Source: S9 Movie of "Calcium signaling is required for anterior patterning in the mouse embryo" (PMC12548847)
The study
The authors film calcium in live mouse embryos from E0.5 to E5.5 with a genetically encoded reporter, and ask whether calcium signalling has a role in the migration of the distal visceral endoderm, a cell population involved in setting up the anterior-posterior axis.

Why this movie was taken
It is the E5.5 (post-implantation) example in the stage series. The embryo is untreated, freshly dissected and from a GCaMP6f x mT/mG cross. GCaMP6f reports cytosolic calcium (brighter when calcium rises; labelled EGFP-GCaMP6f, shown in blue-purple to magenta). Membrane-tdTomato (grey) outlines cells. Left panel: both channels; right panel: GCaMP6f alone. Confocal imaging, apparently a single optical section, every 5 s for about 10 min; the clock runs from 0 to 595 s. Scale bar 50 µm. At this stage the paper describes an elongated egg cylinder: epiblast in the distal half, extraembryonic ectoderm in the proximal half, and a single outer layer of visceral endoderm around both. The distal tip appears to point down.

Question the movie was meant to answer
Does cytosolic calcium change over minutes in the E5.5 embryo, and if so, in which cells and with what timing?

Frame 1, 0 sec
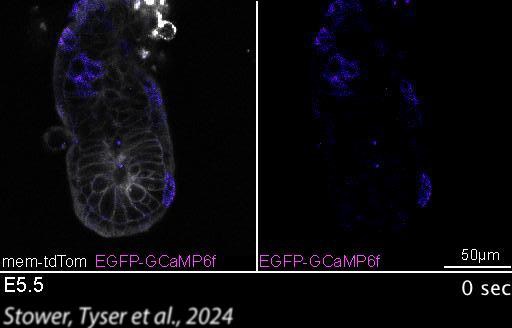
The E5.5 egg cylinder is two tissues joined end to end inside a shared sleeve. Distally, the epiblast forms a polarised epithelium: its wedge-shaped cells radiate around a small central cavity, with membrane-tdTomato concentrated where their apices meet. A few rounded epiblast cells beside the cavity are probably in or near mitosis, since pseudostratified epithelia usually divide apically. Proximally, smaller, less orderly extraembryonic ectoderm cells fill the cylinder, and a thin visceral endoderm wraps both.

In cells generally, cytosolic calcium is held near 100 nM by pumps into the ER and out of the cell; opening ER or plasma-membrane channels raises it within seconds, and the pumps then restore it. GCaMP6f follows such changes, so imaging every 5 s should show which cells signal, how long each rise lasts and whether it spreads.

At time zero the GCaMP6f signal is already uneven. One visceral endoderm cell flanking the epiblast is bright while its neighbours are dim, as are endoderm cells higher on both flanks and a cluster of extraembryonic ectoderm cells on one side. The epiblast is almost dark, apart from tiny spots near the cavity, possibly cell fragments. The isolated endoderm cell may be caught mid-transient, but one frame cannot separate raised calcium from higher reporter expression; a fall back to its neighbours' level would point to calcium.

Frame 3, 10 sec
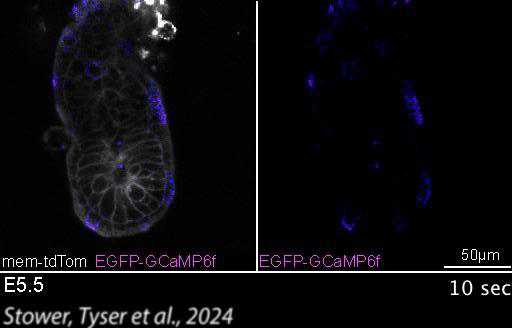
Cytosolic calcium is rising and falling within seconds in individual cells, which settles the earlier ambiguity: reporter expression cannot change this fast, and the membrane outlines stay in place, so focal drift is an unlikely cause. The visceral endoderm cell beside the epiblast stays bright at 5 s and has dimmed by 10 s, probably as pumps clear its calcium. The extraembryonic ectoderm cluster fades over the same interval, but not all at once: its outer cells dim first, and the interior cell is the last to go, leaving a faint cytoplasmic ring around one dark nucleus at 10 s. The cells were lit together at the start, so they may share a signal through gap junctions or released ATP, though chance is possible.

Meanwhile, other endoderm cells fire. One near the distal tip switches on by 5 s and one on the proximal flank by 10 s, far apart and with no visible wave linking them. On the opposite flank the signal strengthens and extends distally, perhaps a wave within one long cell or spread into a neighbour. The epiblast remains almost silent.

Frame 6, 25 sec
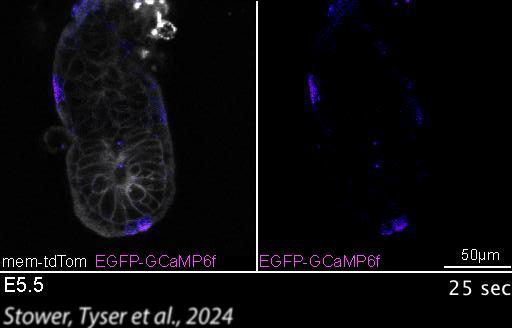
Visceral endoderm cells fire brief, individually timed calcium transients, and two now show spatial spread. On one proximal flank, a small spot at 10 s becomes a cell-length signal that peaks at 15 s, then declines but persists at 25 s. This fast rise and slower fall suggest regenerative release, probably through ER IP3 receptors, followed by pump clearance. On the opposite flank, the proximal part dims while the distal end brightens at 15 s, then that end fades too. This strengthens the idea of a distally travelling wave, though whether it crosses a cell border remains unclear.

Near the distal tip, the cell active at 10 s is silent by 15 s. A separate, initially faint cell strengthens until 20 s, and by 25 s signal also occupies the adjacent endoderm toward the tip. That suggests local cell-to-cell spread, perhaps through gap junctions or ATP, although independent firing is possible. Without a marker, these cells cannot be assigned to the DVE. The epiblast stays nearly silent.

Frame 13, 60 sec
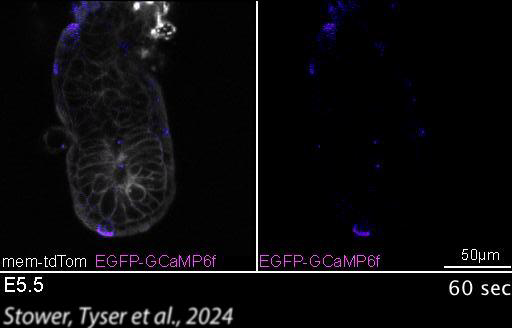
The visceral endoderm's transients run to completion, the layer goes nearly quiet at 40 to 50 s, and then different sites fire. The proximal-flank cell collapses between 25 and 30 s and is almost dark by 40 s, giving a transient of roughly 20 to 30 s, consistent with pump clearance after channels close. In the distal pair, the first-activated cell fades first while the signal nearer the tip lingers to about 40 s, which supports sequential activation.

By 60 s a new endoderm cell is bright on the other side of the distal tip. The tip was nearly silent beforehand, so this is probably independent firing rather than a continuing wave. Its signal is strongest along the outward-facing, apical side, perhaps from local release or from cytoplasm displaced around the nucleus. Proximally, one cell brightens from 55 s and a small focus appears below it, while a focus near the epiblast–extraembryonic boundary peaks at 55 s and is already weaker. The epiblast shows no clear transient.

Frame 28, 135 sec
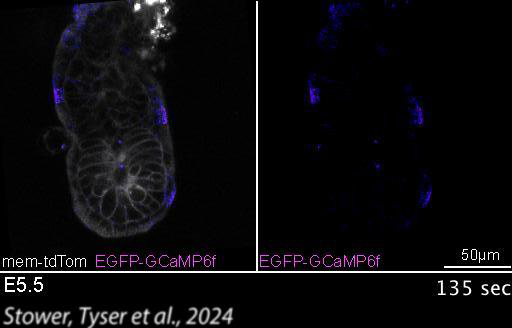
The visceral endoderm keeps generating asynchronous calcium transients, and cells that fired at the start now fire again. The proximal-flank cell that peaked at 15 s reactivates from 110 s after a second lull, peaks near 125 s and keeps signal mainly in its distal part at 135 s. Endoderm opposite it, also last bright at 15 s, returns at 130 s, and the cell beside the epiblast that was bright at 0 to 5 s is lit again at 135 s. Returns after about 110 to 135 s suggest that each cell has its own cycle, probably set by store refilling and recovery of release channels.

Beside the distal tip, the signal extends along the layer by 70 s, and by 85 s it sits further up that flank while the tip has dimmed. That is roughly 1 µm/s, slow enough for stepwise relay, perhaps by IP3 through gap junctions or by ATP, although staggered independent firing remains possible. A cell further up the same flank flashes at 70 s, is dark at 75 s and flashes again at 80 s, so some releases are over within one 5 s interval; it leads this front and probably fires independently. Proximal to it, endoderm over the extraembryonic ectoderm fires along about 23 µm at 75 to 90 s. On the opposite flank, a focus at 85 s becomes a cell-length signal by 95 s and is almost gone by 110 s. The epiblast stays silent; its tiny cavity spots hardly vary, which favours debris over signalling.

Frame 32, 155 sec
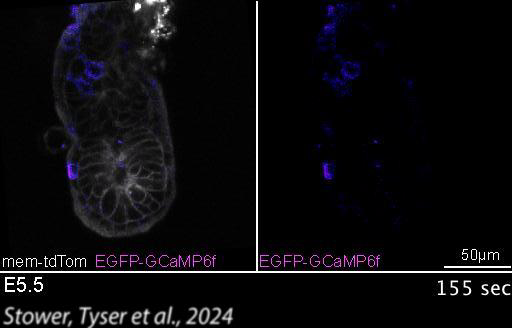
Calcium signalling now clearly involves the extraembryonic ectoderm again, and its cells fire in sequence. One elongated cell switches on at 140 s, the signal broadens beside it by 145 to 150 s, and by 155 s a more interior cell is lit as a cytoplasmic ring around a dark nucleus while the first area fades. This order favours local relay, perhaps through gap junctions or ATP, over simultaneous activation. The overlying visceral endoderm cell had dimmed just as the first ectoderm cell fired. A basement membrane normally separates these tissues, so any link would probably be a secreted signal, and coincidence is equally possible.

In the visceral endoderm, activity on one epiblast flank extends toward the distal tip at 140 s, then fades by 155 s. On the opposite flank, a single cell fires by 150 s and stays bright at 155 s with its neighbours dark, so calcium rises need not propagate. The epiblast remains silent.

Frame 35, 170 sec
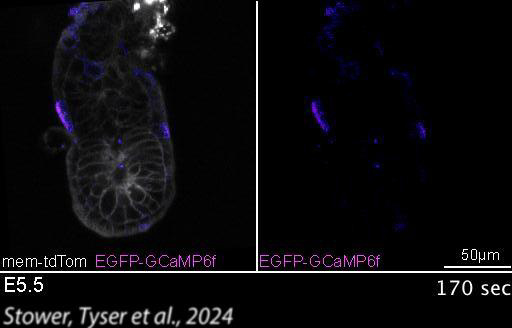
The visceral endoderm moves on to new cells while earlier transients end, and durations differ between tissues. The solitary endoderm cell beside the epiblast goes dark between 155 and 160 s, so its transient lasted only about 10 s, pointing to brief release and fast clearance. The interior extraembryonic ectoderm cell peaks at 160 s, after its neighbours have faded, then declines until 170 s, which strengthens the case for sequential firing.

On the same flank, an endoderm cell over the extraembryonic ectoderm shows a proximal focus at 160 s, lights along its roughly 25 µm length by 165 s and is brighter at 170 s. That is a few µm/s, faster than the earlier apparent relay between cells, as expected if regenerative ER release spreads freely within a cell but pauses at borders. A faint signal at its distal end at 155 s leaves the starting point uncertain.

Across the cylinder, an endoderm cell near the epiblast–extraembryonic boundary brightens separately. The epiblast remains silent.

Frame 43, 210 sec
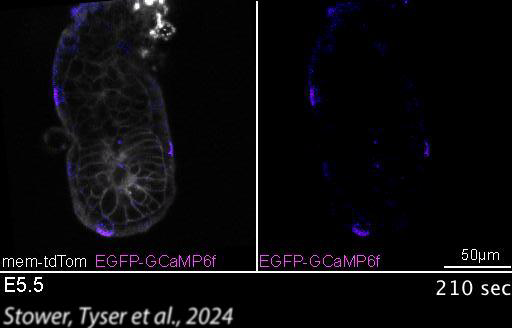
The visceral endoderm keeps handing activity to new sites, and another sequence around the distal tip looks like stepwise relay. Endoderm beside the tip brightens at 175 s, its signal extends toward the tip by 185 s and fades there until 195 s, then a cell just across the tip is bright at 205 and 210 s. Overall this is again about 1 µm/s, but the pause at the handover suits passage across a cell border, or independent firing. The tip cell's signal is strongest apically and curves around a dark centre, favouring cytoplasm displaced around the nucleus over purely local release.

On the proximal flank, the long cell is almost dark by 190 s, after roughly 25 to 30 s. Endoderm above it activates from 190 s, and the strongest signal lies farther distally by 210 s, probably another spreading event. Across the cylinder, one endoderm cell beside the proximal epiblast fires with its neighbours dim. The extraembryonic ectoderm has quietened; the epiblast remains silent.

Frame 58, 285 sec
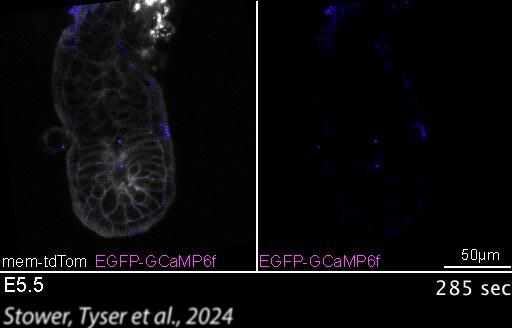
The visceral endoderm goes through a burst of activity, then falls back almost to rest, and several of its cells now prove to repeat. By 220 s at least five sites along both flanks and the tip are active together, but most have dimmed by 235 s, so overlap without obvious coordination could explain it. The likely relay around the tip strengthens: the tip cell and its neighbour up the flank are both active at 220 s, and only the neighbour at 235 s, again roughly 1 µm/s and in the same order as at 70 to 90 s.

On the proximal flank, the brightest region shifts back proximally by 220 s with a weak distal tail, which weakens my earlier reading of simple distal spread. This cell has now peaked at about 15, 125 and 215 s.

The endoderm site beside the epiblast that fired at 220 s is dark by 235 s and fires again from 270 s. It also fired around 75 and 155 s, so it signals about once a minute, and its stores and release channels recover within 50 s. Across the cylinder, the endoderm cell beside the more distal epiblast fires at 270 to 275 s, about 135 s after its last transient and 270 s after its first, which supports a slower cycle of its own. Activity over the extraembryonic ectoderm there moves distally between 240 and 260 s, and a weak signal lies farther distally by 285 s, perhaps another relay. The epiblast remains silent.

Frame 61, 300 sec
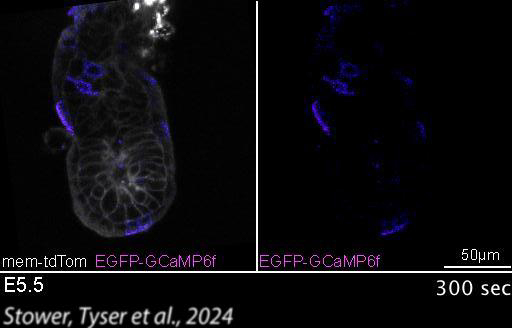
The embryo leaves its lull as the visceral endoderm and extraembryonic ectoderm fire together at several separate sites. On one flank, an endoderm cell near the epiblast–extraembryonic boundary is lit along its roughly 25 µm length by 290 s, peaks at 295 s and begins to decline, consistent with regenerative release sweeping one cell within seconds.

Extraembryonic ectoderm just proximal to it rises over the same interval. An elongated cell leads, and a more interior cell becomes a clear ring by 300 s. This resembles the 140–155 s order, strengthening the case for a preferred local relay. Here the endoderm and ectoderm rise together, so any coupling between these layers lacks a fixed order.

Across the cylinder, two endoderm sites separated by quieter tissue both peak at 295 s and fade. The more distal one has now followed the active endoderm just proximal to it three times, but the delay between peaks has shortened from about 60 to 50 to 40 s. That weakens my relay reading at 285 s, because two cells cycling at slightly different rates would drift like this. Endoderm beside the distal tip has been active since 290 s, its level fluctuating. The epiblast shows no convincing transient.

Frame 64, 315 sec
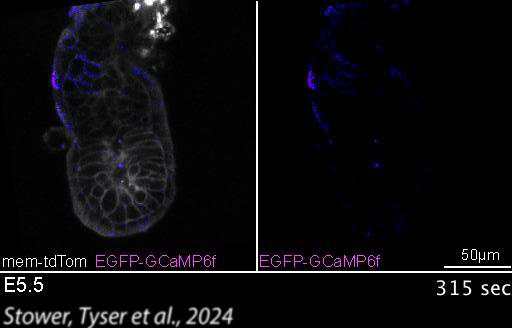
The visceral endoderm and extraembryonic ectoderm are ending their joint burst, while one more endoderm cell fires on the same flank. The cell near the epiblast–extraembryonic boundary has faded sharply by 305 s, then keeps a weak tail, as if pumps clear most of its calcium quickly while slight release continues. A focus appears at 305 s in the endoderm proximal to it, becomes cell-length by 310 s and is strongest at its distal end by 315 s. Because the focus starts away from the earlier cell, direct entry across their shared border is less likely than a diffusible signal or independent firing.

The ectoderm's elongated cell fades first; the interior ring stays strong until 310 s and collapses by 315 s, again matching sequential firing. This time the overlying endoderm follows the ectoderm, which further argues against a fixed order.

Beside the distal tip, the apical signal gives way to a compact patch further up the flank at 305 s, nearly gone by 310 s. This is either a brief relay or a last release within the same cell. The epiblast remains silent.

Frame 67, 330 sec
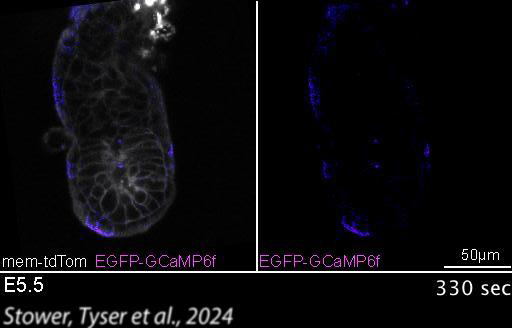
The visceral endoderm over the epiblast half of the cylinder becomes active while a transient on the proximal flank declines. The proximal-flank cell still active at 315 s extends its signal distally, reaching about 25 µm in length at 320 s. That is a gain of roughly 12 µm in 5 s, in the few-µm/s range expected for regenerative ER release within one cell. It is bright at 325 s and has lost more than half its peak signal by 330 s, but is not yet cleared. This is its fourth transient, about 100 s after the last. As it peaks, the weak tail in the endoderm distal to it fades, so that region is not clearly re-excited, perhaps because it is refractory after its own transient.

Three endoderm sites then activate: one beside the proximal epiblast and a weak one next to the distal tip by 325 s, and one on the opposite epiblast flank by 330 s, as the tip signal strengthens apically. They lie tens of µm apart with quiet endoderm between, too far for the earlier 1 µm/s relay, so independent firing is likelier. All three sites also overlapped around 205 to 220 s, as cells with steady cycles would do from time to time. The extraembryonic ectoderm returns to rest; the epiblast stays silent.

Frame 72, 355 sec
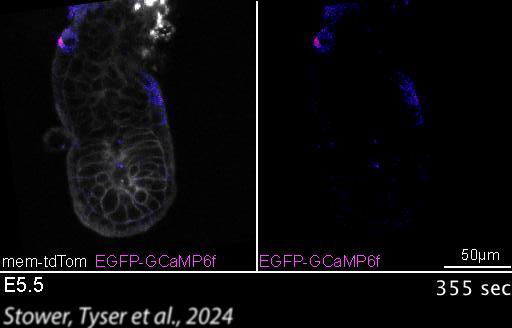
The visceral endoderm completes one burst, falls nearly silent, then starts again proximally. The sites flanking the epiblast peak around 335 s, the signal beside the distal tip narrows toward the tip by 340 s, and all are almost dark at 345 s. Membrane outlines persist, so this is probably calcium clearance; similar transient lengths could explain the joint ending without coordination. On the proximal flank, the declining endoderm transient rises briefly again at 335 s before clearing by 345 s, as if a second, smaller release occurs before calcium is fully removed.

From 350 s, a patch on the opposite extraembryonic flank grows distally by roughly 15 µm in 5 s, a speed that suits regenerative release within a cell. By 355 s it spans about 40 µm, so it may include a neighbour, and its breadth may include underlying ectoderm.

Near the proximal end, an intense focus develops at the outer edge of a rounded cell whose cytoplasm is only weakly bright. Local release or a small adjoining cell could explain this contrast. The epiblast remains silent.

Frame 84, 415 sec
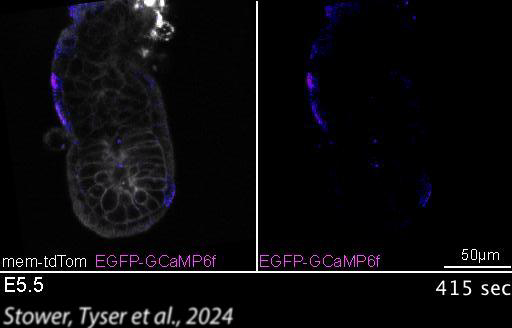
The visceral endoderm again steps its activity distally along the extraembryonic flank, but comparison with earlier cycles weakens relay as the explanation. The broad signal loses its proximal part by 365 s, and the active region reaches the epiblast–extraembryonic boundary by 385 to 395 s, roughly 0.7 µm/s overall. The first step, over the extraembryonic ectoderm, repeats the distal order and 10 to 15 s delay seen around 240 to 255 s, so it may be spread within one long cell or a coupled pair. The step to the boundary is different: its delay was about 60, 50 and 40 s before and is 15 s now, which suits two cells cycling at slightly different rates.

In the rounded proximal cell, calcium fills the cytoplasm around the dark nucleus by 365 s and clears largely by 375 s, which supports local release recruiting one cell over a small adjoining cell.

An endoderm cell near the distal tip fires at 375 to 385 s, about 45 s after the tip cell, compared with 20 to 25 s before, so the relay I proposed between them is also weaker. One beside the proximal epiblast follows at 395 s, a minute after its last transient. After a near-silent 405 s, endoderm over the extraembryonic ectoderm lights along about 45 µm in two bright segments. The distal segment is clearly active at 410 s and the proximal one only at 415 s, so any spread ran proximally. Endoderm beside the distal epiblast fires weakly across the cylinder; the epiblast stays silent.

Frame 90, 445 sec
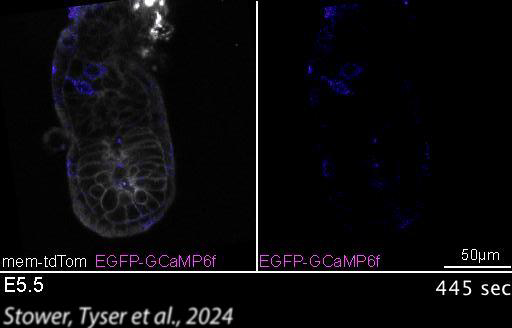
The extraembryonic ectoderm begins another calcium episode as the overlying visceral endoderm finishes its own. If these are the same ectoderm cells as before, they fire at about 0, 150, 300 and now 445 s, suggesting a roughly 150 s rhythm, perhaps set by store refilling or recovery of IP3 receptors. The order is less fixed than I proposed: a weak focus at the interior cell's edge appears by 435 s, before the elongated cell lights at 440 s. Both are active at 445 s, the interior one as a ring.

In the endoderm on that flank, the two bright segments join at 420 s. They fired separately earlier, near 80 and 125 s, for example, so they are probably neighbouring cells rather than one long cell. The distal one started first and clears first, as expected if activation ran proximally, but the proximal one led at other times, so independent cycles that happen to overlap fit as well. Only a small focus and faint residue remain at 445 s.

Weaker endoderm signals come and go across the cylinder and at the distal tip. By 445 s, new weak sites flank the epiblast and one lies beside the tip. In the epiblast, only a barely detectable glow appears beside the cavity from about 430 s, too weak to call a transient.

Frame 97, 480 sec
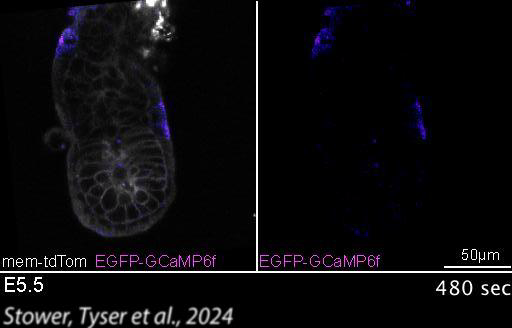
The visceral endoderm runs a brief burst around the epiblast, then its activity moves to both proximal flanks. Endoderm cells on the two epiblast flanks and one beside the distal tip peak together at 450 s. The flank cells drop sharply by 455 s, whereas the cell beside the tip keeps more than half its signal until 460 s. A cell at the tip, already faint at 450 s, peaks next and stays apically bright until 470 s. The two distal cells lie about 30 µm apart with quiet endoderm between them, so staggered independent firing is likelier than 1 µm/s relay. The two flank cells also peaked together near 215 and 335 s, which could reflect a shared cue or simply cycles of about 60 and 120 s that coincide.

The extraembryonic ectoderm fades gradually after 450 s, as pumps outpace calcium release. Over it, endoderm on one flank fires as a broad patch by 470 s. A separate distal focus appears at 475 s, and a continuous 30 µm band follows at 480 s. The distal focus probably spread back proximally at a few µm/s, so this is not a simple distal wave.

Across the cylinder, the rounded proximal cell fires again after about 110 s, suggesting its stores have refilled. Its cytoplasm is lit before its outer-edge focus intensifies, which weakens my view that the focus recruits the cell. The epiblast shows no convincing transient.

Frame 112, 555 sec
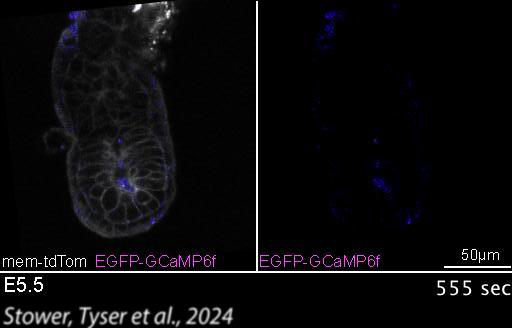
The visceral endoderm keeps firing cell by cell, and the epiblast now shows its first candidate transient. From 545 s a roughly 15 µm patch, larger than the persistent cavity spots, glows beside the cavity, where epiblast apices meet; it peaks at 550 s and is already declining at 555 s. It is probably calcium rising in the apical part of an epiblast cell, where a barely detectable glow appeared around 430 to 460 s, but a fragment drifting into focus is possible, so "silent" becomes "rarely active, if at all".

On one extraembryonic flank, the endoderm band gains a separate proximal segment by 490 s, and both clear by 505 s, so any handover here ran proximally. Across the cylinder, an endoderm cell near the boundary is active from 490 s and peaks around 505 s. More proximal endoderm then lights as an intense focus by 520 s, extends distally to about 25 µm by 530 s and fades by 540 s, about 105 s after its last transient. The focus arises roughly 10 µm from the earlier signal, favouring a diffusible cue or independent firing over direct entry.

An endoderm cell beside the distal tip fires at 540 s and has cleared by 555 s. It comes 160 s after its own last transient but 85 s after the tip cell, compared with 20 to 45 s before, so it probably follows its own cycle rather than a relay from the tip.

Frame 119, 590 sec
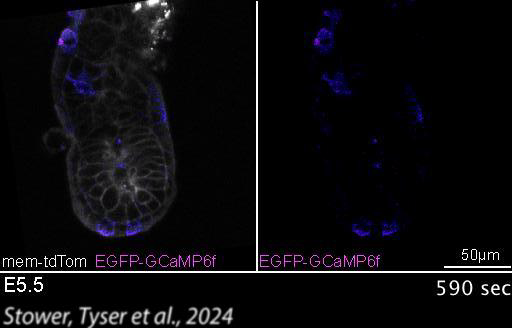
The epiblast's candidate transient decays as calcium clearance would predict: the patch beside the cavity shrinks at 560 s and is gone by 570 s, while the nearby spots persist. This favours a brief rise in one epiblast cell, though a fragment leaving focus remains possible.

The extraembryonic ectoderm fires again by 585 s, about 140 s after its last episode, which strengthens the proposed rhythm if the cells are the same. The rounded proximal cell also repeats after roughly 110 s, so its recovery cycle appears to be separate. Endoderm distal to it is active from 565 s and lights toward it by 580 s, so proximal relay could have triggered it.

On the opposite flank, endoderm activity steps distally at about 1 µm/s, again suggesting relay. Activity beside the distal tip also shifts inward, and two tip cells light by 585 s and strengthen apically by 590 s. Endoderm flanking the epiblast completes shorter transients, showing that spread remains optional.

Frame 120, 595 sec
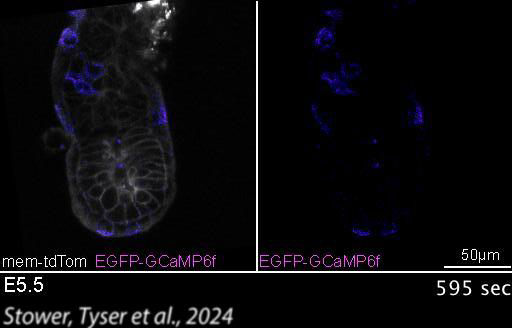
The extraembryonic ectoderm carries its new calcium episode inward. The first-lit cells stay active at 595 s, and a more interior neighbour becomes a cytoplasmic ring around a dark nucleus. This matches the order at 140–155 s and 290–300 s, so inward relay looks common, though the 435 s episode shows it is not obligatory.

On the same flank, a visceral endoderm cell just above the epiblast boundary lights along about 20 µm within 5 s. Its distal end was already faint at 590 s, so regenerative release probably ran proximally, at up to a few µm/s. Across the cylinder, endoderm activity loses its proximal part and concentrates distally, with the same roughly 10 s delay as in earlier cycles. The two tip cells are already dimming, leaving mainly apical signal. The rounded proximal cell loses its outer-edge focus while its cytoplasm stays lit, so the two clear separately.

The epiblast is quiet again. Over these ten minutes, calcium signalling belongs mainly to the visceral endoderm, where many cells fire four to nine times, each at its own fairly even interval of about 60 to 150 s and without a shared beat. The extraembryonic ectoderm group recurs in a similar way. Whether either affects DVE migration cannot be judged here.

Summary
The E5.5 egg cylinder keeps cytosolic calcium low in most cells, and individual cells raise it briefly and repeatedly. In the visceral endoderm, GCaMP6f shows transients of about 5 to 25 s over the epiblast, the distal tip and the extraembryonic ectoderm throughout the movie. Fast rises followed by decay suggest release from internal stores, then pump clearance. The same stretches of endoderm, mostly single apparent cells, fire four to nine times. Many do so at fairly even intervals: about 60 s for a cell beside the epiblast, 100 s for one over the extraembryonic ectoderm, 115 to 120 s for two sites on the opposite flank, 130 s at the tip and 150 s just up the flank from it. Their phases differ, so bursts (near 80, 220 and 335 s) alternate with lulls (45–50, 405, 555 s), no more than expected if each cell's timing were independent.

One group of extraembryonic ectoderm cells is active at 0 s and again from about 140, 290, 435 and 585 s, often with a more interior cell following. The epiblast stays almost silent, apart from one doubtful transient at 545–565 s. Tissue architecture is largely unchanged.

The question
Yes: cytosolic calcium changes over seconds to minutes, mostly in the visceral endoderm and repeatedly in a local group of extraembryonic ectoderm cells. The movie answers this clearly for these two tissues. The frames at 155, 300, 445 and 595 s show different endoderm cells lit while membrane outlines persist, so expression differences or focal drift are unlikely explanations. Timing is near-regular within many endoderm cells but not shared across the layer; the ectoderm group recurs about every 145–150 s. The answer is only partial for the epiblast, where one weak patch leaves activity uncertain, and for spread, because one section misses cells out of plane. Other E5.5 embryos of the paper (S10) also show repeated firing, with fairly even intervals of about 100 to 175 s at some sites. This movie is one embryo, with no DVE marker, migration readout or perturbation.

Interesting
1. Many endoderm cells, and the ectoderm group, behave like oscillators with their own periods. Store refilling and IP3-receptor recovery could set each period. Asynchronous calcium oscillations are also described in resting MDCK epithelium (PMC13244296). Confidence in the recurrence is high, in regularity fairly high for the endoderm and moderate for the ectoderm, from four to nine events per site. Longer 3D imaging, with SERCA or IP3-receptor inhibition, would test it.

2. Calcium seems to step along the layer at about 1 µm/s, but most neighbour pairs do not keep their delay. The tip cell and its neighbour drift from 20 s apart to 85 s; a boundary cell drifts from 60 s behind its proximal neighbour to 10 s ahead. Independent cycles explain these better than relay. One stretch over the extraembryonic ectoderm does fire in distal order, 5 to 15 s apart, in all six cycles, as one long cell or a coupled pair. Confidence is fairly high for the drift and low for the cause of the locked pair. Volumetric imaging with segmented cells, then gap-junction blockers and apyrase, would test it.

3. The epiblast barely signals beside an active endoderm. Lack of reporter is an unlikely cause: in other E5.5 embryos of the paper, epiblast cells give bright transients, in one case after a neighbouring endoderm cell (S14) and in another from apical to basal (S15). Epiblast events may simply be rare or out of plane. Confidence in the contrast is high, in its cause low. Longer volumetric imaging would give the event rate, and applied ATP would test whether the cells can respond.

